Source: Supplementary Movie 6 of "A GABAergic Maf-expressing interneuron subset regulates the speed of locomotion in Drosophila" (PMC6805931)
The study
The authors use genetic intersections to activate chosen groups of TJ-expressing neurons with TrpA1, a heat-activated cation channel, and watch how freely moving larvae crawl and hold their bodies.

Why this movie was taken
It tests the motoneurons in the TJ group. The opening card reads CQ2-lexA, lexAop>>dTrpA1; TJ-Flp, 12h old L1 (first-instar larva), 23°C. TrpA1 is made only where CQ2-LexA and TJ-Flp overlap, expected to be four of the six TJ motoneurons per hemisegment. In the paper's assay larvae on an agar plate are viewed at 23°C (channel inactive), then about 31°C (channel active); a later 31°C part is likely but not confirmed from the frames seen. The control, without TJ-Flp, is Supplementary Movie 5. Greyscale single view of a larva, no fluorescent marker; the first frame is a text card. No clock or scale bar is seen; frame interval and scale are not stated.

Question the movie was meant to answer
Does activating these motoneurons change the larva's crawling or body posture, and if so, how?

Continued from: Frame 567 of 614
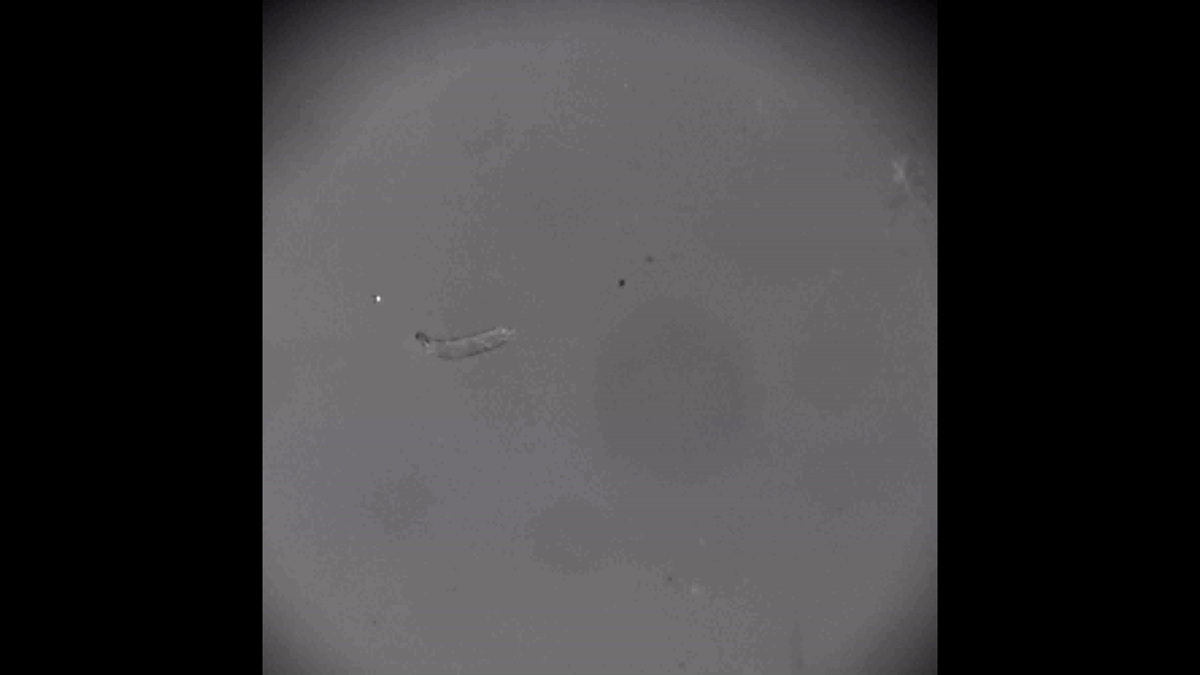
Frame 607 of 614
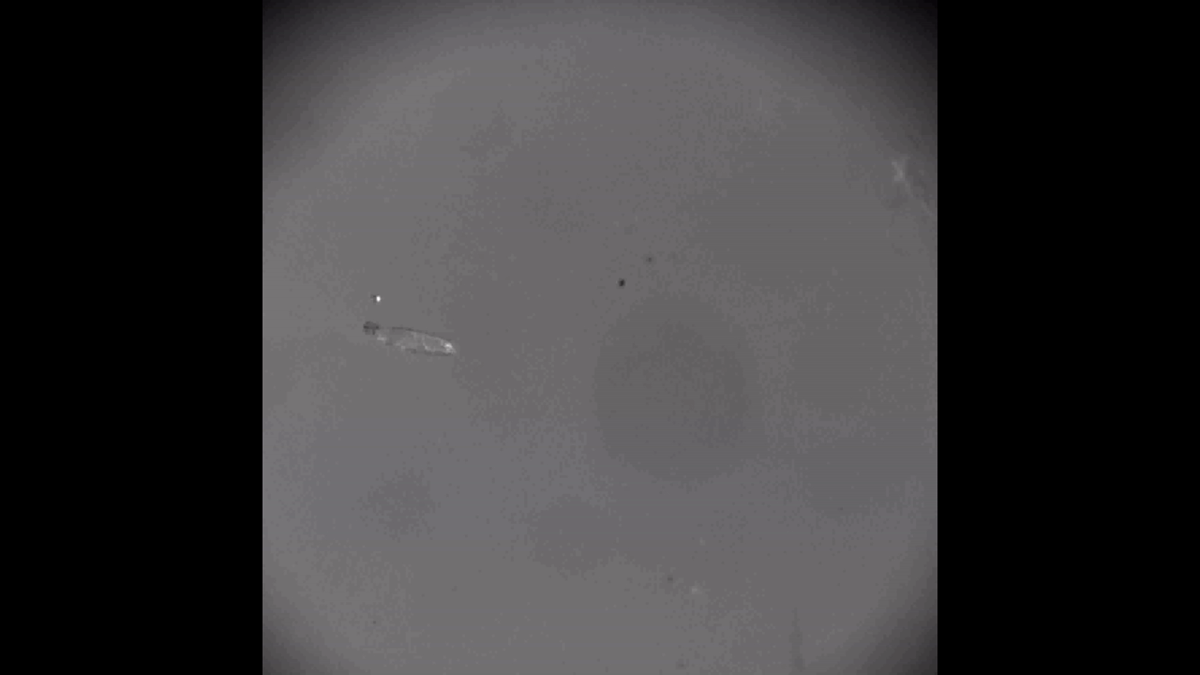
Even with the heat switch presumably open, the larva completes the turn its head began and relaxes back to an almost straight body. At first the front is angled and the trunk forms a shallow curve. The rear is then drawn round, and the head-to-tail axis swings by roughly 15 to 20 degrees toward the side the head had chosen. Inner-side muscles probably shortened first and have since lengthened, so presumed TrpA1 drive is not holding them contracted.

The standstill in which the head swung ends within a few frames, and three strides follow, centred near frames 571, 585 and 600, again about 12–16 frames apart. In the last, the head extends before the tail catches up and the body shortens by about a tenth. The stride rhythm therefore resumes at its earlier 31°C rate while the bend is still unwinding, which fits the waves themselves bringing the rear into line. The larva covers a little over half a body length, about the earlier 31°C pace.

Across the 31°C phase, crawling and steering persist without gross postural change. Subtle slowing or dorsal arching would need measurements from many larvae.

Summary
The larva's nerve cord moves a soft, fluid-filled body. From other work, motoneurons are recruited segment by segment from tail to head, and one-sided anterior contraction steers (PMC3156121). CQ2 labels the U motoneurons, which serve dorsal muscles (PMC6754208). CQ2-LexA with TJ-Flp should place TrpA1 in a few of the TJ motoneurons, so that warming drives them outside their turn in the wave. No clock is shown, so times are frame numbers.

At 23°C (frames 73–333) the larva crawled head-first in regular strides about 20 frames apart, each a little over a fifth of a body length, with reversible bends. The card at frame 337 announced 31°C; warming itself was not shown. At 31°C (frames 411–607) a larva, perhaps another individual, took about twelve strides of similar size, mostly 12–16 frames apart. It stood still at frames 411–421 and nearly halted around two sharp head swings (near 437 and 563). Its overall pace was therefore only about a tenth faster. Its axis swung by about 40° up to frame 489, then by a further 45° or so. Body length and proportions matched those at 23°C.

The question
In this movie, presumed activation does not stop crawling or fix the body in an abnormal posture. Frames 151–333 give the baseline; frames 411–607 show continued strides, turning and relaxation, without progressive shortening or a sustained curl. The assay can show a gross effect: in Supplementary Movie 4, with TrpA1 in all nerve-cord TJ neurons, the larva stays in place at 31°C and is about a tenth shorter.

The movie answers partly. A subtle effect remains open: the control larva without TJ-Flp (Supplementary Movie 5) shortened its stride interval from 20 to 12 frames and, once moving, crawled roughly 1.7 times as fast. Here the interval fell from 20 to about 14. One larva per condition, different amounts of turning and unstated playback cannot separate slowing by TrpA1 from individual variation. TrpA1 expression and firing are not shown, and dorsal arching is hard to see from above.

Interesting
Warming sped up this larva less than the control, mainly because it halted around turns (frames 411–441, 557–569) and its strides were less regular. TrpA1 drive might lengthen the pause between waves; in other work speed varies mostly through that pause (PMC10409504). It may equally be ordinary turning. Confidence is low. Stride interval in straight runs only, in many larvae of both genotypes at both temperatures, would decide.

The net turns go to the same side of the larva in both phases (frames 151–333 and 411–607), whereas the control's net turns go to the other side. This could be chance, individual bias or an uneven cue across the plate. Confidence is low, with so few turns. Rotating the plate and tracking many larvae would separate these.

Body length fluctuates slightly more from stride to stride at 31°C (standard deviation about 4% against 2% at 23°C), a change not seen in the control. Turning and outline errors could contribute. Confidence is low. Higher magnification with segment-by-segment tracking would test whether the driven dorsal muscles relax less completely.

